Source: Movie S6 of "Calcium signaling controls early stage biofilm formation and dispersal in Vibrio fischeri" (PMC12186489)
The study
The authors adapt a static time-lapse assay to watch the squid symbiont V. fischeri form and leave biofilms on glass, and test environmental and genetic factors. Diluted bacteria settle for 1 h in borosilicate glass-bottomed wells, are washed three times and get fresh tTBS (Tris-buffered tryptone-salt) medium. Imaging starts 45 min later at 25°C.

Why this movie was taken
It varies when calcium chloride is added and how much. All panels are wild-type strain ES114 in label-free differential interference contrast (40x air objective); there are no fluorescent markers. Top row: left, 10 mM calcium added only after the washes, just before imaging ("Ca at start"); middle, 10 mM calcium also present during the 1 h settling step; right, blank. Bottom row: 10, 20 and 40 mM calcium; whether calcium was present during settling in this row is not clearly stated. One frame every 5 min for 10 h (121 frames). No clock or scale bar; the matching figure images are 46 µm wide, but the movie's width is not stated.

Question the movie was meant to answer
Do the time of calcium addition and its concentration change how the bacteria behave on the glass over 10 h, and if so how?

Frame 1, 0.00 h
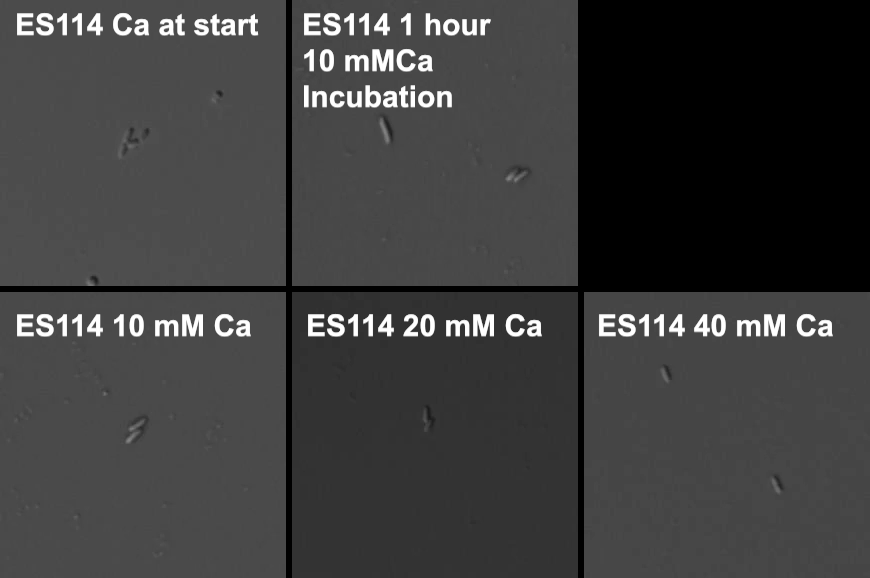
*Vibrio fischeri* is a rod-shaped marine bacterium that lives free in seawater and also colonises the squid light organ, where aggregating in a biofilm helps it get established. A surface biofilm starts when cells hold on to the glass, divide and keep their daughters attached; leaving means losing those bonds and swimming off. Other work shows that calcium raises cyclic-di-GMP through the calcium-responsive enzyme CasA, induces cellulose and SYP polysaccharide genes, and slows swimming in a dose-dependent way (PMC8576532). Those polysaccharides are not what makes an early clone hold, however: in a companion movie of this study, mutants lacking cellulose, SYP and the adhesin LapV still build clones. Without added calcium, another companion movie shows almost no clumping. The timing comparison asks whether calcium must be present while cells first attach; the dose series asks how the response scales.

At this point each population is only a handful of founders that survived the washes: single rods at 40 mM, touching pairs at 10 and 20 mM, a pair and a lone rod in the well settled in calcium, and a loose cluster of about four where calcium has just been added. The pairs are probably recent sisters. With so few founders per field, starting density cannot reveal a calcium effect on attachment, and the larger start-calcium cluster is about one doubling ahead.

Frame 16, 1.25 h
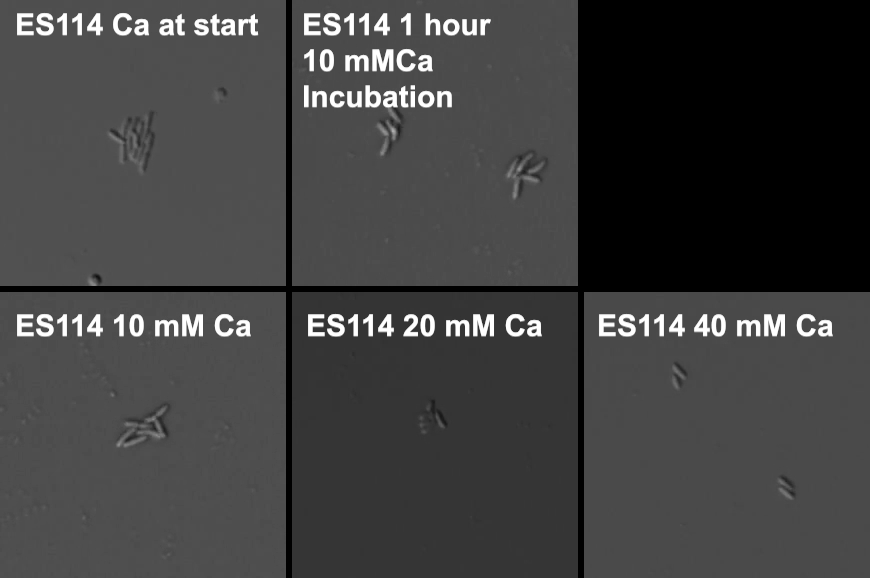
The founders are now dividing and keeping their daughters on the glass, so each lineage is becoming a small clone. At 10 mM calcium successive divisions come about 30–45 min apart: the 10 mM pair has become about six rods, the pair settled in calcium has grown similarly, and its lone neighbour has become about five. The cluster given calcium at the start has reached roughly ten. Growth alone can explain these clusters.

At 40 mM, each single rod has divided once, at about 0.2–0.4 h, and its two daughters have not yet divided an hour or so later. No cell has been lost, so these lineages are really cycling more slowly at first. High calcium or the extra salt could cause this, but two founders per well are thin evidence. The sisters, born end to end, pivot until they lie side by side, so contact between them or with the glass persists after division; this also supports reading the initial pairs as sisters.

At 20 mM some daughters stand on end instead of lying flat, so they hold to the clone by one pole. The other clusters remain mostly flat and loose, with no clear timing effect. One rod that appeared beside the start-calcium cluster at 0.83 h was gone by the next frame, so not every contact holds.

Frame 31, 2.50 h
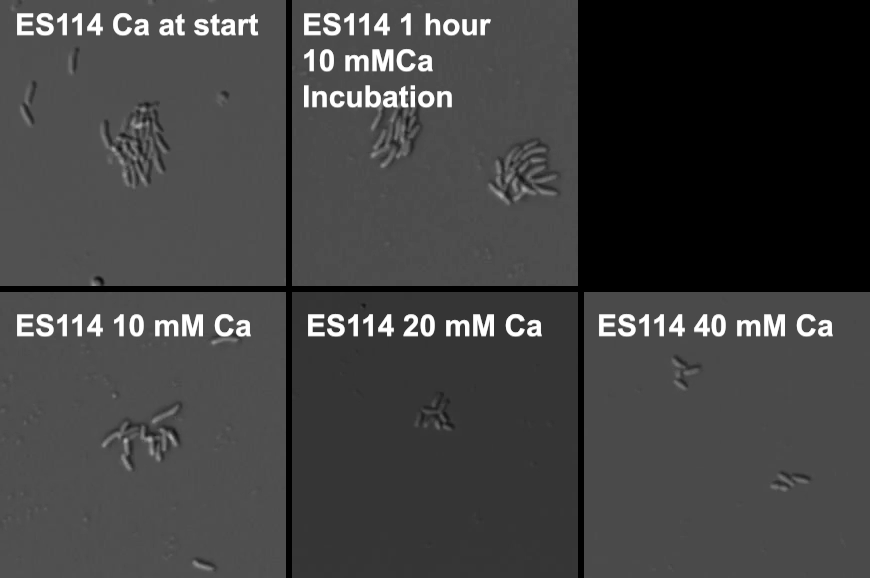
The attached clones keep enlarging by division, but not every daughter stays. Both clusters settled in calcium have grown to a dozen or more rods each, and the start-calcium cluster to more than twenty, with some rods now lying across others, the first sign of a second layer. The 10 mM clone has about a dozen and 20 mM roughly seven. Ground covered by the 10 mM clones doubles about hourly.

At 40 mM, both daughters of one founder divide together at 1.42 h, about 75 min after the first division, against 30–45 min at 10 mM. One of the resulting four rods is then gone at 1.83 h, and the lineage restarts from three; the other lineage has four. These lineages therefore lag through a slower early cycle and some loss, and high calcium does not yet guarantee that sisters stay together.

At 10 mM, rods repeatedly pivot and splay into an open, branched group, suggesting that contacts persist at poles or short stretches while elongation pushes neighbours around. Single rods also land away from the clones: one beside the start-calcium cluster stays from 1.83 h and is a pair by 2.50 h, probably by division. At 20 mM, visitors at 1.42 h and 1.83 h each leave within about 10 min. Neither timing nor dose yet changes clone architecture clearly.

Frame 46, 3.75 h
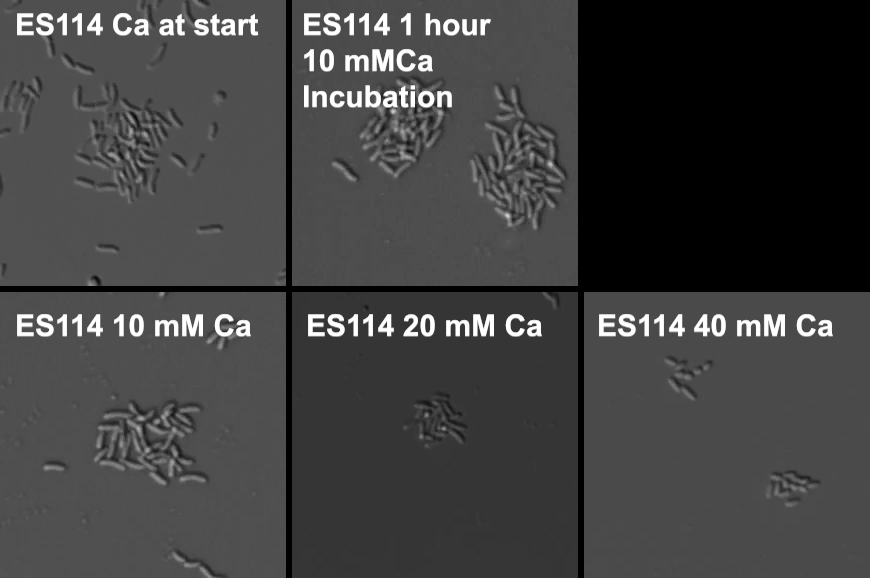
Growth still dominates, but cells are now also moving between the attached clones and the medium. The main start-calcium clone has roughly doubled; rods overlap in its middle and splay at its edge, while its neighbouring pair has grown into a small group. From 2.83 h, single rods appear around them. Some are gone within minutes, yet close to ten are scattered there by 3.75 h. They are probably daughters shed nearby and settling again, though arrivals from elsewhere are equally possible.

The two clones settled in calcium have also more than doubled, with fewer strays: one rod lands at 3.25 h and stays. That might reflect firmer cohesion from earlier calcium, or just fewer neighbours. One clone extends an end-to-end chain, so sisters remain joined at their poles.

The 10 mM clone reaches thirty or more rods, 20 mM about fifteen to twenty, and the 40 mM lineages about six and ten. Covered ground has grown about 2.4–2.6-fold at 10 mM, 2.2-fold at 20 mM and 1.9-fold at 40 mM since 2.50 h, so clones still build up somewhat more slowly at the highest dose. Part of that is loss: the smaller 40 mM lineage drops two daughters at 2.83 h. High calcium does not block growth, but it gives smaller clones at the same hour.

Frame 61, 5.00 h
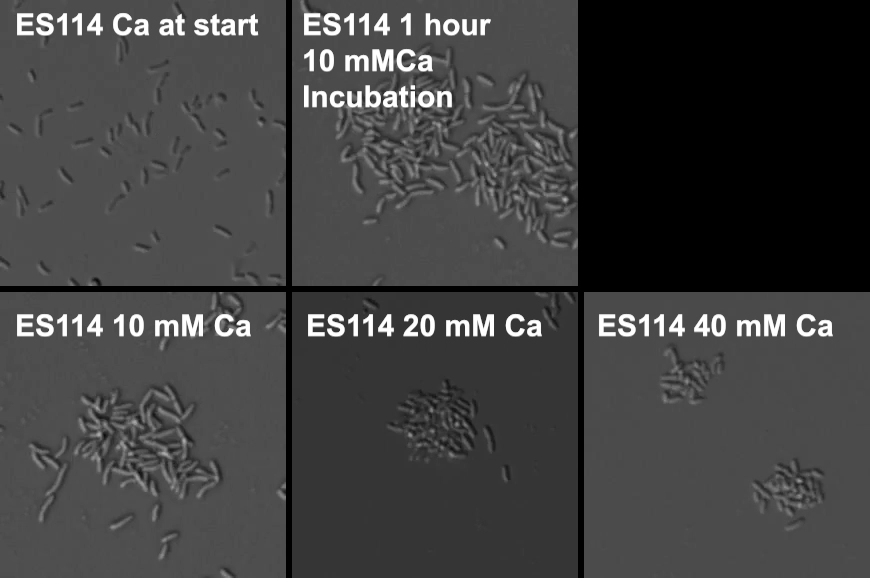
The wells now diverge: the start-calcium clone disperses suddenly while the others stay together. It spreads by growth and stays cohesive, with an overlapped centre, through 4.50 h. One frame later it has broken apart, and the small clone beside it goes in the same 5 min. Covered ground falls from about a third of the field to a tenth by 4.75 h, so most rods have left and scattered singles and pairs remain. Loss this fast and this well shared fits active release followed by swimming, rather than slow crowding at the edge. Falling cyclic-di-GMP could drive it. In other work, low cyclic-di-GMP lets the protease LapG cut the adhesin LapV in this species (PMC12369385), but LapG cannot be the main route here: in a companion movie, clones without LapG break up at about the same time as wild type.

The clones settled in calcium instead keep growing, spread and meet, though rods splay at their edges. Earlier calcium might give firmer cohesion. The start-calcium well also began with more founders and so is ahead in growth, and one field per condition cannot separate these.

All three dose wells keep their clones. The 10 mM group is open with outlying rods and chains, while 20 and 40 mM grow more compactly, a first hint that more calcium tightens cell–cell contact.

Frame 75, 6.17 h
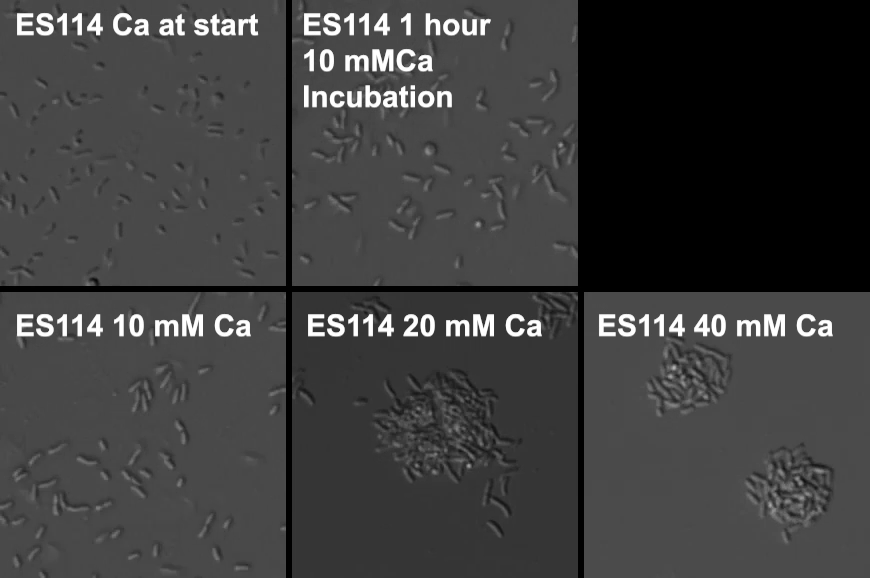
At 10 mM calcium, the attached clones now disperse even when calcium was present during settling. The two clones settled in calcium, by then touching, are intact at 5.17 h and largely gone 5 min later; the 10 mM dose clone opens at 5.25 h and breaks up by 5.33 h. Most rods leave, but a minority stay exactly where they were as singles, pairs and small fans, so contact between cells fails more completely than these cells' hold on the glass. Early calcium therefore does not prevent release. The roughly 40 min delay relative to start-calcium is less than one doubling of its larger founder cluster, so growth alone could explain it.

The 20 and 40 mM clones instead keep growing as sisters stay bound. The 20 mM clone now covers nearly as much glass as the 10 mM clone did at breakup and is more crowded and overlapping, so clone size alone probably does not set off release. A well-wide cue, such as falling oxygen or nutrients, is likelier, with higher calcium perhaps holding cyclic-di-GMP up against it. But the 20 and 40 mM clones also started more slowly, so a cue that follows total cell number would reach them later anyway.

In the start-calcium well, scattered rods have become more numerous and about a third shorter, suggesting continued division with slowing growth, plus resettling.

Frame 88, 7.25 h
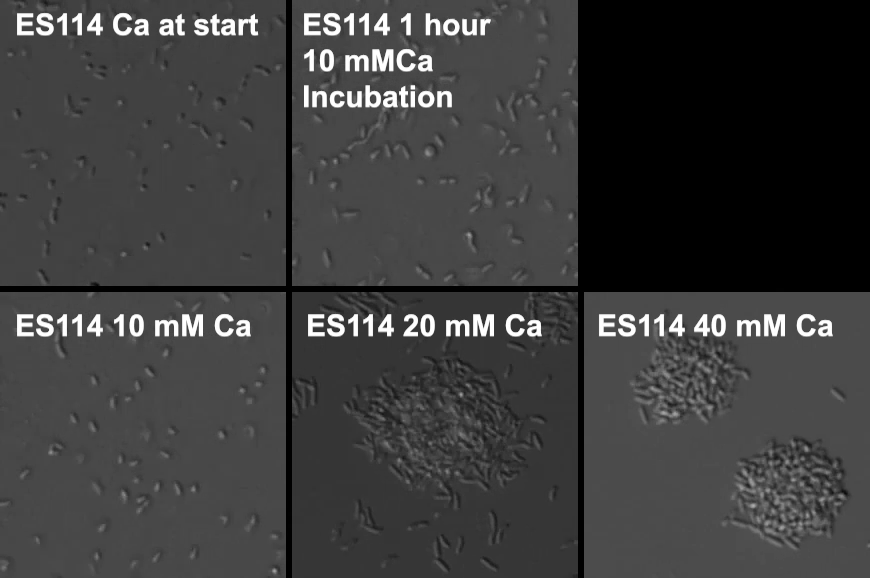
Calcium dose now separates three behaviours: scattered cells at 10 mM, a loose clone that still holds at 20 mM, and tight cohesion at 40 mM. In the 10 mM dose well and the well settled in calcium, rods repopulate the glass until about 6.5–6.67 h, then thin out and become visibly shorter. The start-calcium well also thins, and a brief end-to-end chain seen near 6.4 h does not rebuild a clone. Shortening fits division outpacing elongation as nutrients or oxygen run down, though some rods may be tilted. Cells grown without added calcium shorten and fill the field in the same way in a companion movie, so this is probably the culture ageing rather than a consequence of release.

The 20 mM clone enlarges its footprint about one and a half times, but its edge frays and detached rods and small groups accumulate nearby. These may be shed daughters or arrivals from neighbouring clones, so cohesion is perhaps weakening without wholesale dispersal.

Both 40 mM clones nearly double in footprint as compact mounds, with a single stray landing at 7.25 h. Their crowded interiors suggest daughters being pushed upward, probably because stronger cohesion resists sideways spreading.

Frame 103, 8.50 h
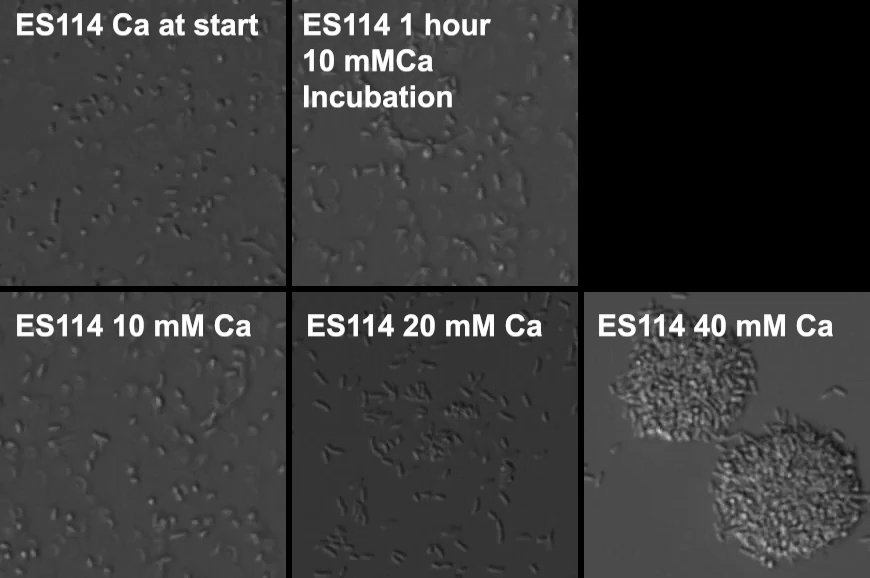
The 20 mM clone now disperses too, more than two hours after the 10 mM clones, and more slowly. It is largest at 7.42 h; its crowded centre then thins, gaps open by 7.83 h, and by 8.08 h only scattered rods and small rafts remain. Release that took 5–10 min at 10 mM is thus spread over about 40 min. Neighbouring clones at the field edge vanish over the same period, which supports a shared well-wide cue. Many rods have left the field, while the rafts suggest uneven loss of adhesion. Higher calcium thus goes with later and more drawn-out release, perhaps because cyclic-di-GMP stays higher. But the field is at least as full at release as it was at 10 mM, so slower early growth and later depletion could account for part of the delay.

At 40 mM, both mounds keep growing and their margins touch at about 8.4 h, with no release yet. A lone rod nearby divides by 7.92 h, one daughter is gone by 8.33 h, and the other divides again by about 8.5 h, so cohesion is not absolute and these cells are now cycling fast.

In all the 10 mM wells, short cells still come and go. Chain-like strands shift position in two of them, but no clone re-forms.

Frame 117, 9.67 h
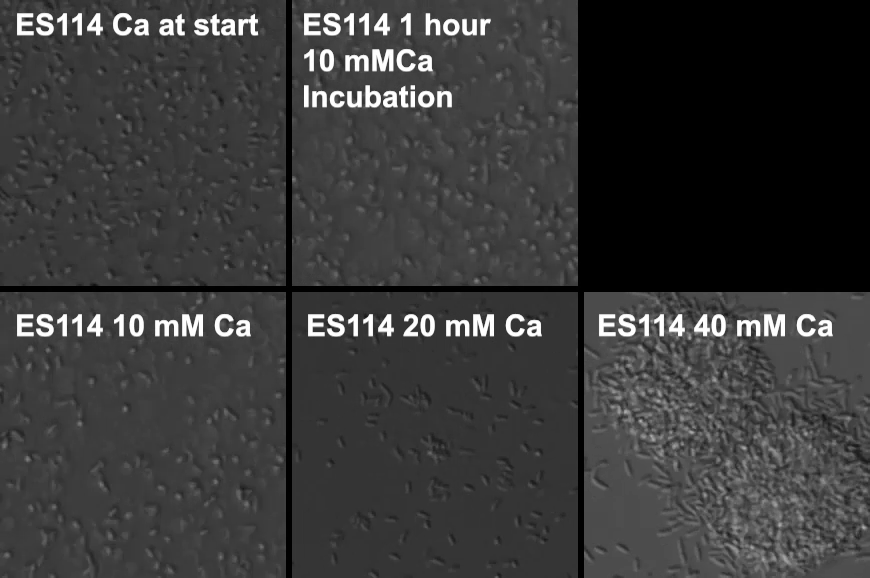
The 40 mM clones are now loosening, so even the highest calcium dose delays release rather than preventing it. Both mounds keep their compact margins until about 8.92 h. Edge rods then splay outward, and the two clones, touching at only one point before, join along a broad front by 9.25–9.50 h. By 9.67 h dozens of separate rods lie around them. Crowding could push edge cells out, but so many detached rods in under an hour exceed what division of the few earlier strays could supply. Weakening contact between cells is therefore likely, as an early stage of dispersal, though crowded cores remain. Unlike the sudden departures at 10 mM, the released rods stay on the glass in view: ground covered by cells is still rising.

At 20 mM, rods thin further and stay short while a few rafts hold. Short cells become much denser in the start-calcium well and also increase in the well settled in calcium, without rebuilding clones. They are probably swimming or settling from a crowded medium without cohering. Timing thus matters little by now, whereas dose goes with how long cohesion lasts.

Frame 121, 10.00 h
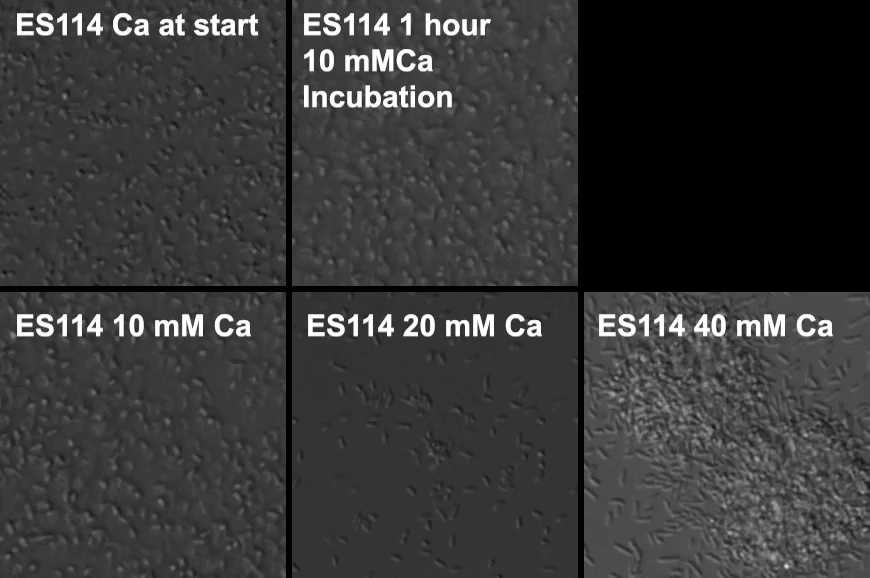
The 40 mM clones are now in clear dispersal, which strengthens the early-release reading. From 9.67 h their margins break up steadily into separate rods, which spread over glass that was nearly bare, and the mounds grow more open and diffuse. Contact between sisters is therefore failing faster than division can rebuild the clone, though nothing here shows which bond is lost. A crowded core remains when the movie ends and most freed rods are still in view, so complete release is not shown.

At 10 mM, short cells become much denser in the dose well, now matching its two counterparts. Most change position between frames and many are blurred, so they are probably swimming or drifting just above the glass rather than rebuilding a biofilm. At 20 mM, the same small rafts hold and little else changes.

Across this movie, release starts at 4.5 h where calcium came late, 5.2 h in the other two 10 mM wells, 7.4 h at 20 mM and 9 h at 40 mM. It is abrupt at 10 mM and gradual at the higher doses. Dose thus goes with how long cells stay bound, while timing shifts release by about 40 min; unequal founders and slower early growth at high calcium contribute to both, and each condition is one field.

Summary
*Vibrio fischeri* founders hold on to the glass, divide and keep most daughters, so each builds a clone; later the bonds fail and the cells scatter. Up to 4 h all wells mainly grow. The 10 mM clones double their footprint about hourly; 20 and 40 mM start more slowly (about 90–100 min in the first 2 h), partly because 40 mM lineages cycle more slowly and lose a few daughters, then speed up. Release comes in sequence. Cells given 10 mM calcium at the start break apart at 4.50–4.58 h, those settled in calcium at 5.17–5.25 h and those in the 10 mM dose well at 5.25–5.33 h, most rods leaving within 5–10 min. The 20 mM clone thickens, then disperses over about 40 min from 7.4 h. The 40 mM clones become compact mounds, loosen from about 9 h and still have a crowded core at 10 h. Short cells later crowd the 10 mM wells without rebuilding clones.

Other work shows that calcium raises cyclic-di-GMP through CasA and induces cellulose and SYP genes (PMC8576532), and that low cyclic-di-GMP lets LapG cut the adhesin LapV (PMC12369385). In this study's companion movies, however, mutants without cellulose, SYP and LapV still build clones and release near 5 h, and a mutant without LapG releases at much the wild-type time. The bond that calcium holds here is therefore probably something else. CasA matters: without it clones are sparse and gone by about 4.3 h, and cells with extra CasA at 20 or 40 mM stay massed to 10 h.

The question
Partly answered. Higher concentration goes with longer cohesion and later, slower release: at 6.17 h the 10 mM cells are scattered while 20 and 40 mM hold, and at 8.50 h only 40 mM holds. The 10.00 h frame shows that 40 mM delays dispersal without preventing it. Companion controls support a real calcium effect: without added calcium clones barely form, and in the chelated (EGTA) well the clone breaks up within minutes at about 3.2 h while the vehicle control holds to about 5.1 h. But cells cover about a quarter to a half of the field at release at every dose, so slower early growth and later depletion at 20 and 40 mM may explain part of the delay.

Calcium during settling matters little. The start-calcium well releases about 40 min earlier than the well settled in calcium, and earlier than six wild-type 10 mM wells in the companion movies (4.9–5.6 h). It also began with about twice the founders, and one doubling would account for the shift. Each condition is one field, founder numbers differ, and there is no salt-matched control for the doses.

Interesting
1. Separate clones in one well release together: within the same 5 min in the start-calcium well and in the well settled in calcium, and over the same 40 min at 20 mM. This suggests a shared cue such as falling oxygen or nutrients; the legend of a companion movie reports that coordinated dispersal does not need autoinducers. Confident of the synchrony, less of the cue. Test by perfusing fresh medium, controlling oxygen, adding spent medium, and matching starting density across doses.

2. After release at 10 mM, cells shorten by about half and crowd near the glass without forming clones. Cells without added calcium do the same in a companion movie, so this is probably the culture ageing, not a result of release. Fairly sure they shorten, though tilted rods may exaggerate it. Test by measuring tracked cells, then replacing the medium and following attachment with a cyclic-di-GMP reporter.

3. Release changes character with dose: abrupt at 10 mM, where a few rods stay in place on the glass; drawn out at 20 mM, where small rafts hold to 10 h; and fraying from the edge at 40 mM. Cell–cell and cell–glass bonds may fail separately, and at different rates within a clone. Tentative. Test in replicate fields by adding EGTA at different times and doses, and by screening mutants in other surface adhesins, since LapV, LapG and the two polysaccharides appear largely dispensable.

